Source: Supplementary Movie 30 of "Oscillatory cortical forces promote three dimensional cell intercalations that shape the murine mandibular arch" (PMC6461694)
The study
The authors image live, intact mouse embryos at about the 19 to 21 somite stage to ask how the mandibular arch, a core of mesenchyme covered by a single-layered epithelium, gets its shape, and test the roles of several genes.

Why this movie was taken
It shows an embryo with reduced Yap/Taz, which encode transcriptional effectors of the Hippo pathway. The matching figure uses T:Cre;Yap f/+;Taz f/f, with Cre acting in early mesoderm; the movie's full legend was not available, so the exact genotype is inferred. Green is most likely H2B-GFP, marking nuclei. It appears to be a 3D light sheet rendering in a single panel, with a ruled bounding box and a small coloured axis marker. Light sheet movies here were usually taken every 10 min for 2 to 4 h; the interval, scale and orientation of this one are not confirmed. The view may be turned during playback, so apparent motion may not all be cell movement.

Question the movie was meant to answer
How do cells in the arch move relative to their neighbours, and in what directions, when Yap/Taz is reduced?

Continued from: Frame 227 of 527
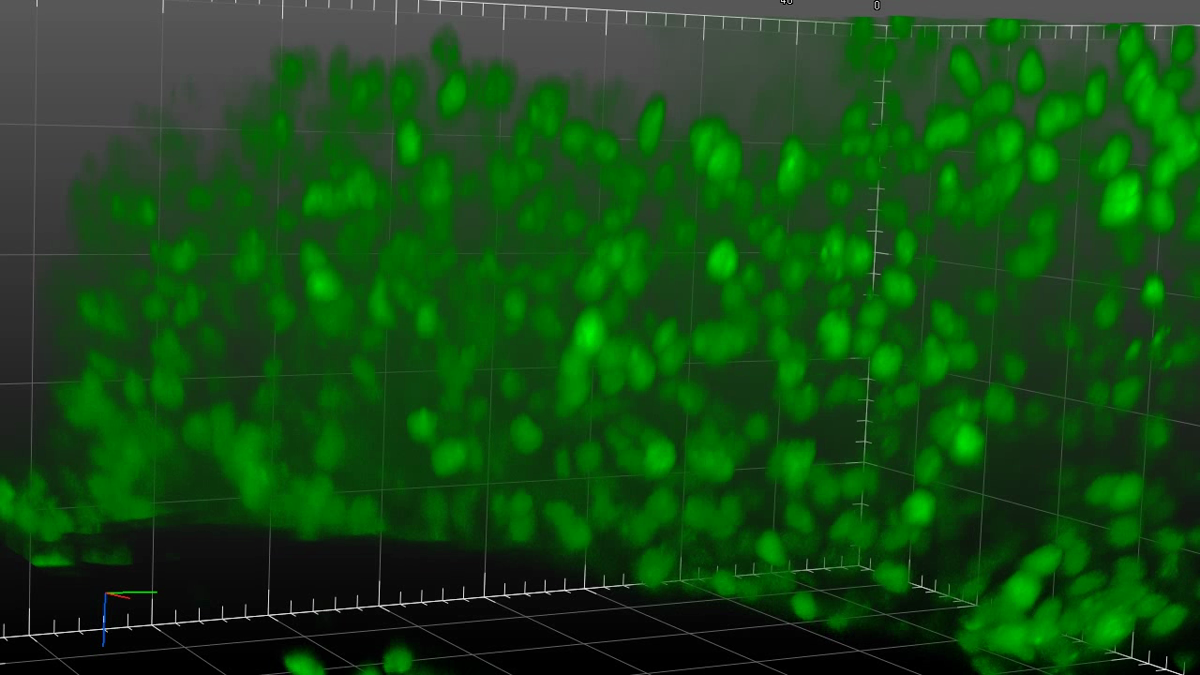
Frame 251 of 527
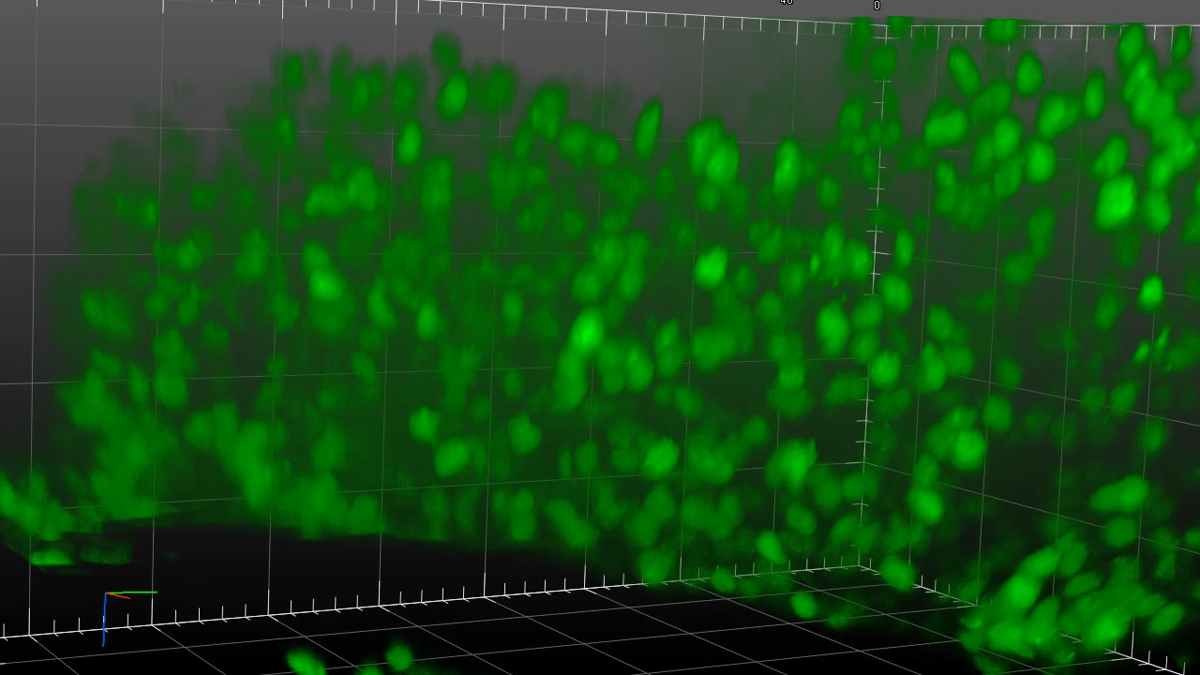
The mesenchyme holds still and then takes another small converging step at the end. Cells at the far side edge toward the dense upper group, cells in and beside that group shift back and settle, and the central cluster barely moves. Below the dense group, some cells rise slightly and move opposite to the cells above. That is opposite to the earlier upper-lower sliding, so a slight rocking or tilt of the embryo now seems likelier than sustained shear. No directed intercalation appears.

The speckled nucleus loses its compact outline: one bright clump now lies to the side and smaller specks sit below, next to a smoother oval body. Two equal chromatin masses would be expected from division, so this uneven scatter favours apoptotic fragmentation, although an overlapping neighbour may supply the oval. If so, this is a second possible dying cell, but without a control or a lineage label it cannot be tied to Yap/Taz loss. Nearby, a bright nucleus moves down and tilts relative to its neighbours, probably ordinary jostling.

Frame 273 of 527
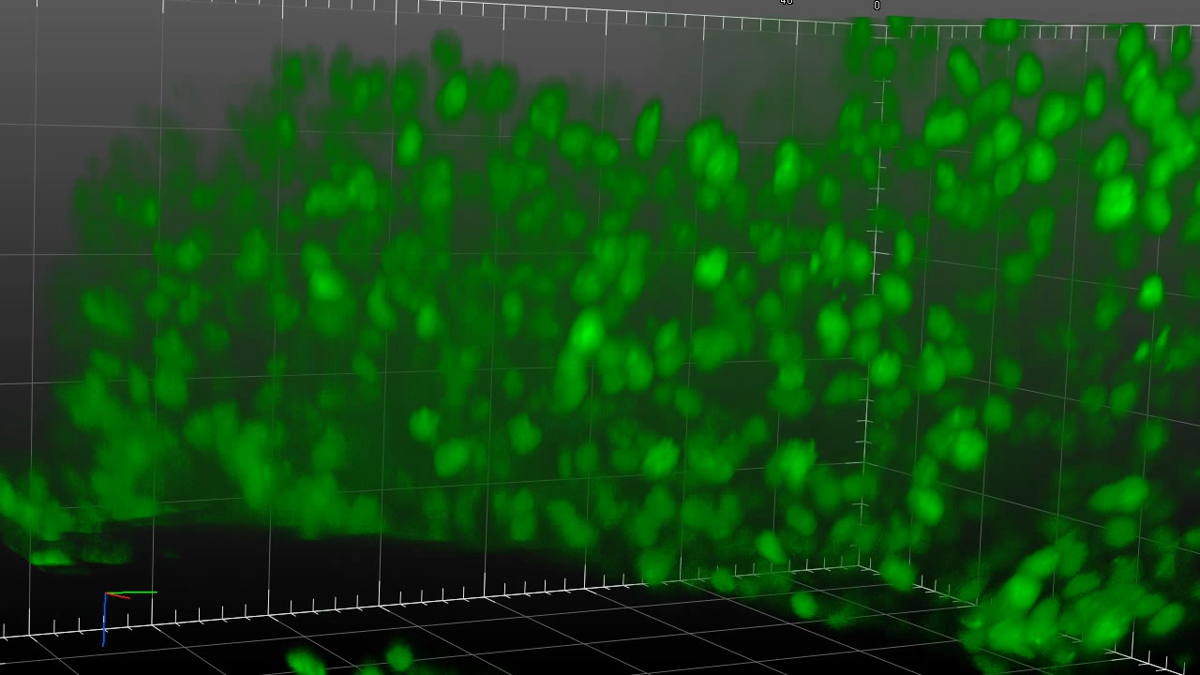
The mesenchyme does not visibly change: nuclei keep their positions, tilts and neighbours, including the brightest central nucleus, the slender column below it and the rounder cells alongside. The scattered chromatin pieces beside the dense group are unchanged too. Living nuclei would not repeat this exactly, so one recorded volume is almost certainly still on screen, and this stillness says nothing about motility when Yap/Taz is reduced. Nor does it strengthen the case for cell death, because fragments count as persistent only if they survive into a new volume.

Ten recorded volumes have appeared so far, the recent ones about 25 frames apart. At the usual but unconfirmed 10 min interval, the nine steps between them would span about an hour and a half. The next volume should show whether the column separates further from its neighbours, as early intercalation would predict, or moves along with them.

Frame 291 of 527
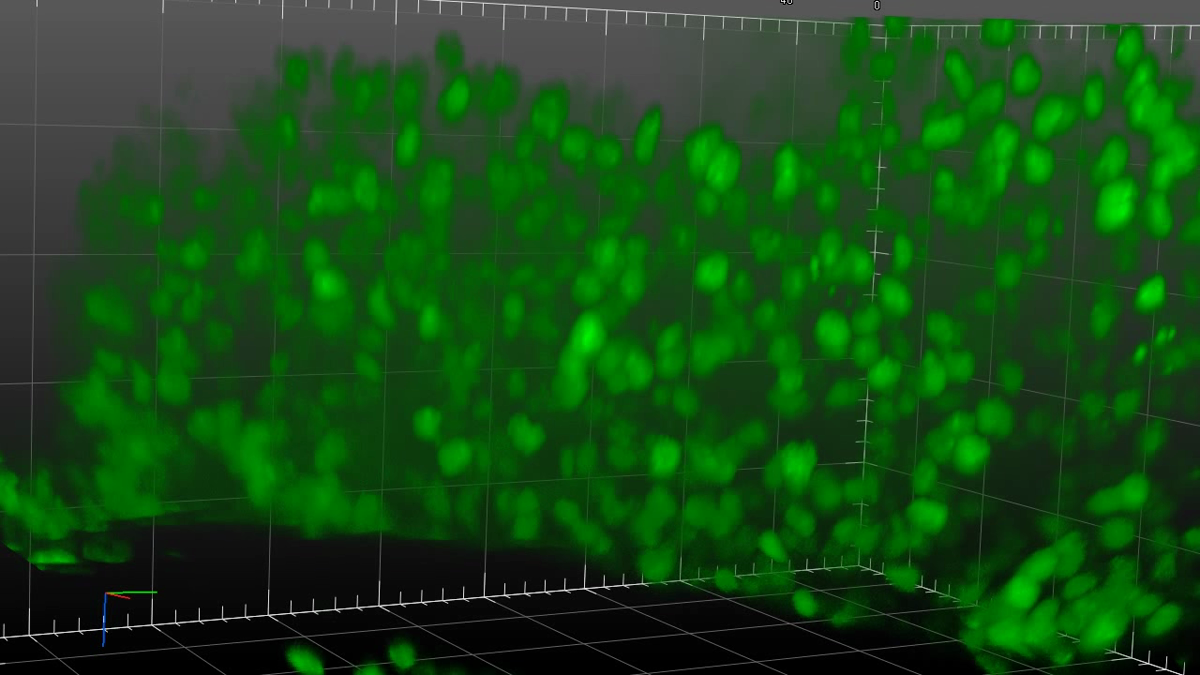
The mesenchyme takes one small step right at the start and then holds still, moving mostly as a connected tissue. Cells far from the dense upper group again edge toward it, several in that group shift slightly back, and the central cells barely move. The slender column travels with the brightest nucleus and its rounder neighbours instead of separating further, so this step gives no support to early intercalation there. Compaction and whole-embryo drift or tilt remain unresolved.

Individual cells still adjust locally. Near the lower tissue edge, a bright upright nucleus turns to lie more horizontally, more than its neighbours do, so it probably rotated or changed shape. Within the upper group, two nuclei that were distinct now line up as one elongated profile, which could be closer packing or overlap in depth.

The scattered chromatin pieces beside that group survive into this new volume without forming paired daughters, which makes apoptotic fragmentation likelier than mitosis. The older fragments also persist.

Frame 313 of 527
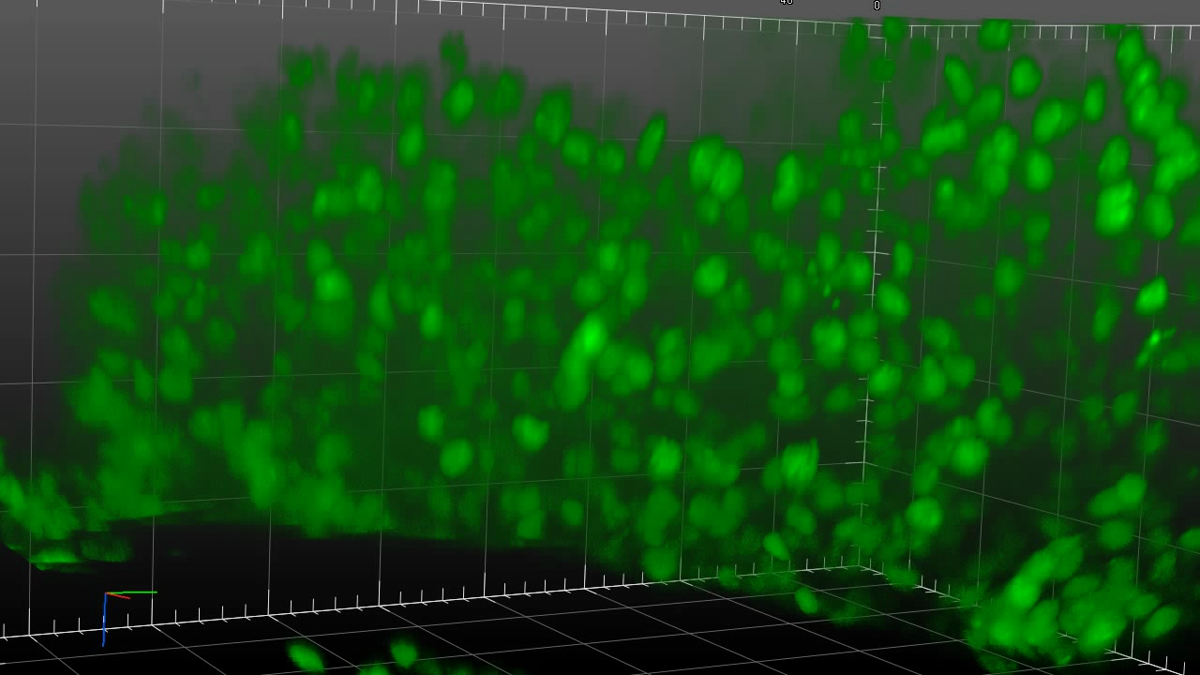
The mesenchyme takes one more small converging step early in the interval, then holds still. Cells far from the dense upper group edge toward it, many beside that group shift back and settle, and the central column stays with the brightest nucleus. Neighbours are largely kept, so there is still no directed intercalation, and compaction cannot be separated from embryo drift or tilt.

The clearest local change is in the scattered chromatin beside the dense group. Its largest piece dwindles, leaving a loose chain of small specks, which further favours apoptotic breakup over division. The smooth round nucleus just below becomes mottled. Its chromatin could be condensing for mitosis, or it could be an early dying cell; overlap is also possible.

The older fragments draw together into a compact bright streak, which could be shrinking debris or pieces aligned in depth. In the upper group, the elongated profile separates into two nuclei again, so its earlier alignment was probably transient overlap rather than lasting closer packing.

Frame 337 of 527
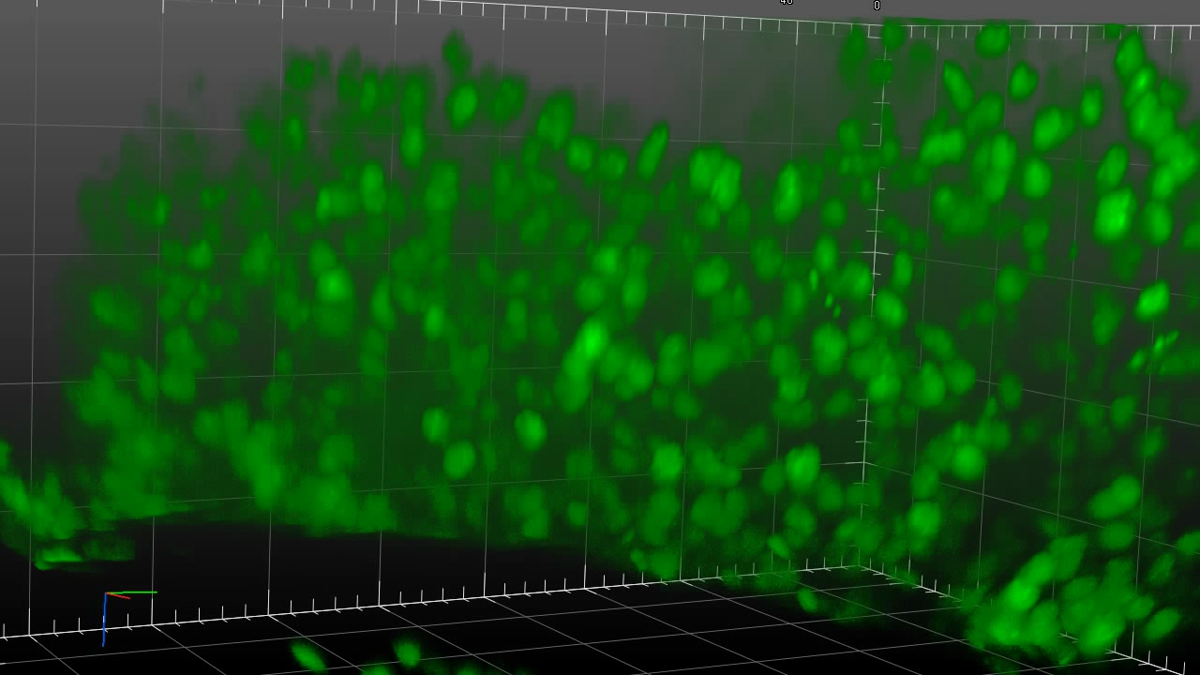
The mesenchyme holds still for about half the interval, then takes one small step and stops. Cells far from the dense upper group edge toward it, those in the group shift back and settle, and the central column stays with the brightest nucleus. Neighbours are kept, so the tissue shows no directed intercalation, and compaction and embryo drift remain inseparable.

The mottled nucleus below the scattered chromatin becomes smooth again. That argues against the mitosis or early death I suggested; overlap with other nuclei more likely caused the mottling. The scattered specks persist as three small separate bodies with no daughters, which still fits apoptotic debris. The older bright streak loosens into several dimmer pieces, so its compactness was probably an alignment in depth rather than shrinkage.

In the upper group, two nuclei stacked end to end now overlap as one long profile with a lengthwise seam. Repeated joining and parting there suits small cell shuffles or depth overlap, rather than progressive neighbour exchange.

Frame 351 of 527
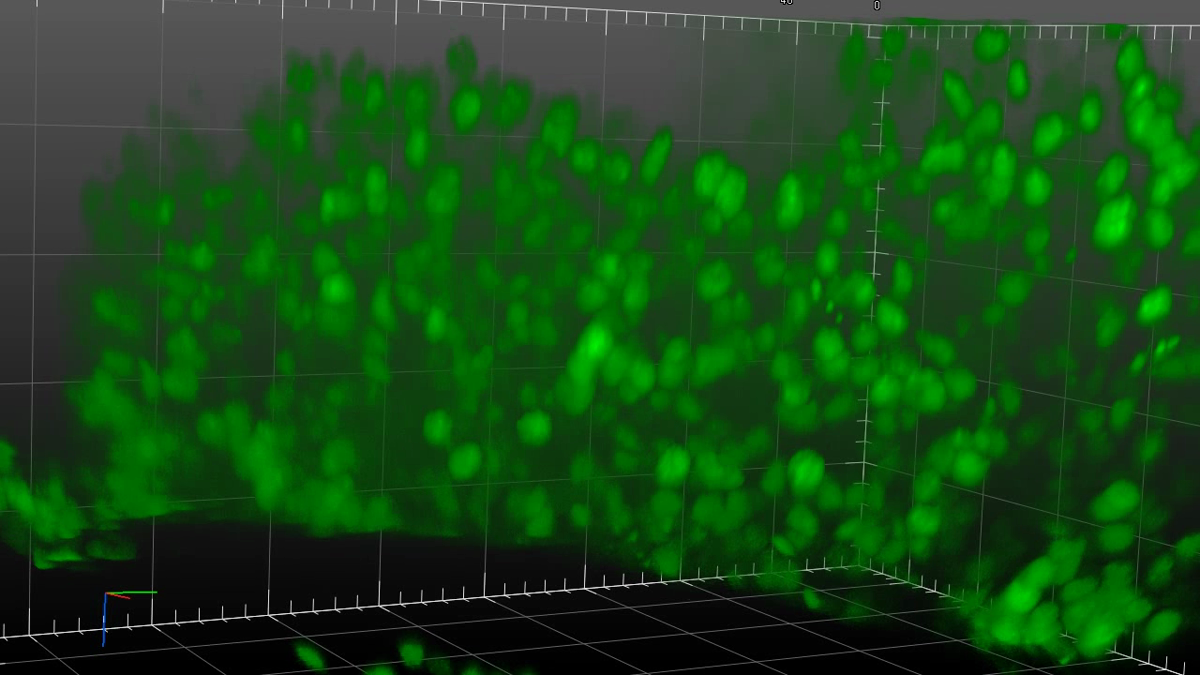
The mesenchyme holds still for nearly the whole interval, then takes one small step as a connected tissue. Cells in the middle of the arch, including the brightest nucleus and its column, move toward the dense upper group at least as much as those at the far edge, while many cells in that group mainly settle. The centre had been almost stationary in recent steps, so uniform recession in depth fits less well. Embryo drift or tilt, or uneven tissue deformation, could produce this.

The clearest local change is below the scattered chromatin, where two nuclei previously separated by a gap now nearly touch, with a smaller profile between them. This could be local packing or an early neighbour change, but overlap in depth is possible. The round nucleus alongside becomes uneven again; its earlier recovery makes overlap likelier than mitosis.

The three specks travel with their neighbours and form no daughter nuclei, still consistent with apoptotic debris.

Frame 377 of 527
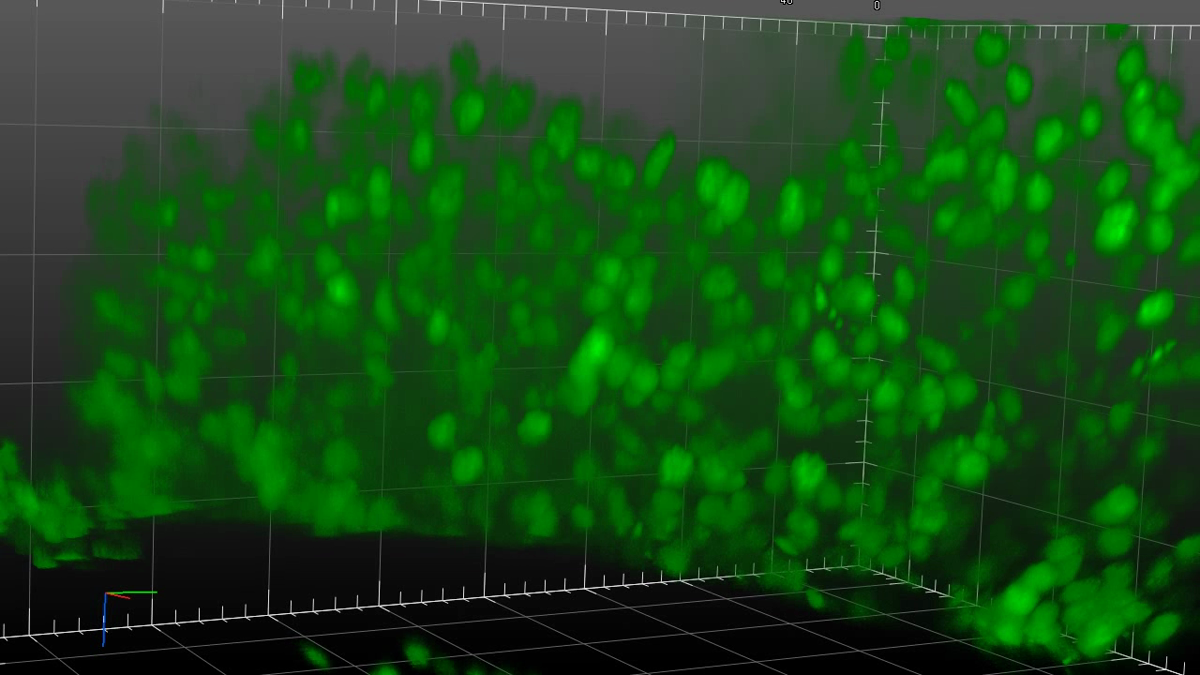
The mesenchyme holds still for nearly the whole interval and then takes one small step much like the previous one. Central cells, including the brightest nucleus and its column, shift toward the dense upper group about as far as those at the far edge, and settle more, while cells in and beside that group mainly settle. A shift shared by the far side and the centre twice in a row fits drift or tilt of the embryo better than compaction centred on the middle of the arch, though compaction is not excluded. Directed intercalation remains undetected.

The local exception is the row of round nuclei below the scattered chromatin. A gap opens between two of them, the middle one narrows and becomes upright, and the small profile above this row, beside a larger nucleus, fades. The closer packing seen there may thus have been transient jostling or overlap in depth, which weakens my suggestion of an early neighbour change.

The scattered chromatin travels with its neighbours, its upper piece brightening, and the older fragments form a slanting string. Near the lower tissue edge, a few small bright specks beside a larger nucleus also persist into the new volume. None makes paired daughters, so apoptotic debris remains the likelier reading.

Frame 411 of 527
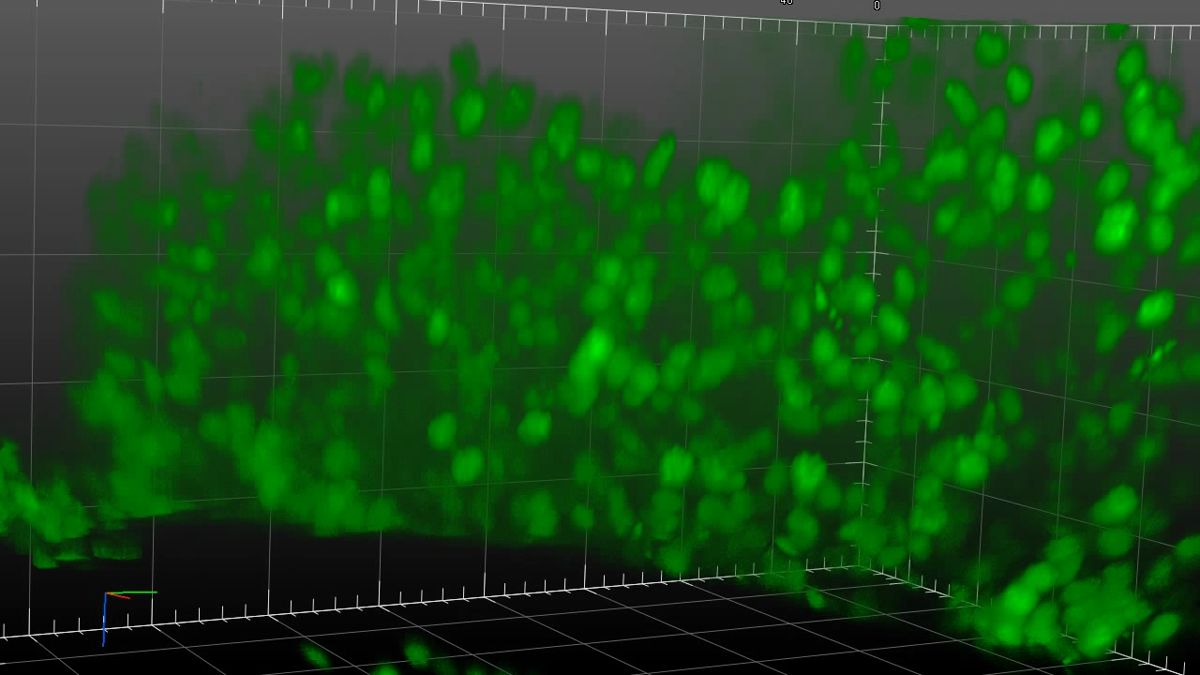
The mesenchyme shows no visible change over this interval. The brightest central nucleus, the slender column beneath it, the rounder cells alongside and the row of nuclei below the scattered chromatin all keep their positions, tilts and neighbours. Exact repetition across so many cells again means that one recorded volume is probably being held, so it says nothing about motility when Yap/Taz is reduced. For the same reason, the unchanged chromatin pieces add no support to the apoptosis reading, and the gap in the round-nucleus row cannot yet be called lasting or transient.

This hold spans at least 34 frames, longer than the roughly 25-frame spacing of many earlier steps. Volumes are therefore held for uneven times, so biological time is better counted in volumes than in frames. This is the fifteenth, which would be about 2 h 20 min into the recording at the usual but unconfirmed interval.

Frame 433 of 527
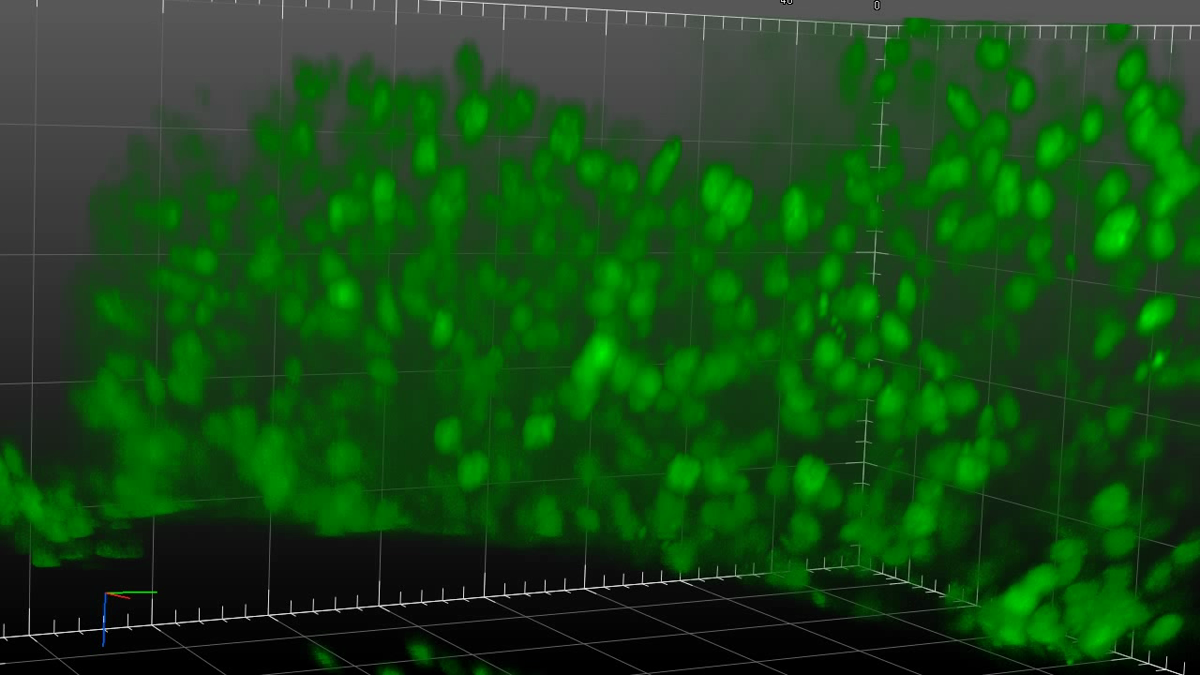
The mesenchyme takes one small step at the start and then holds still, moving almost as a single block. Central cells, including the brightest nucleus and its column, shift toward the dense upper group at least as far as cells on the far side, and nearly all upper and central cells also settle slightly. The arch did much the same in the last two steps, and cells in the dense group have begun to shift the same way too. Such a shared shift is explained more simply by embryo drift than by compaction, while slight rising among a few lower cells beneath the dense group leaves room for tilt. Neighbours are kept, so there is still no directed intercalation.

In the round-nucleus row, the narrowed middle nucleus becomes broader again, so its thinning was probably a reversible shape change, rotation or depth overlap.

The scattered chromatin persists into this new volume as an upper piece and a chain of specks. The older fragments contract from a string into one bright spot with a dimmer neighbour. Neither forms matched daughters, consistent with apoptotic debris, though the older pieces may simply be realigned in depth.

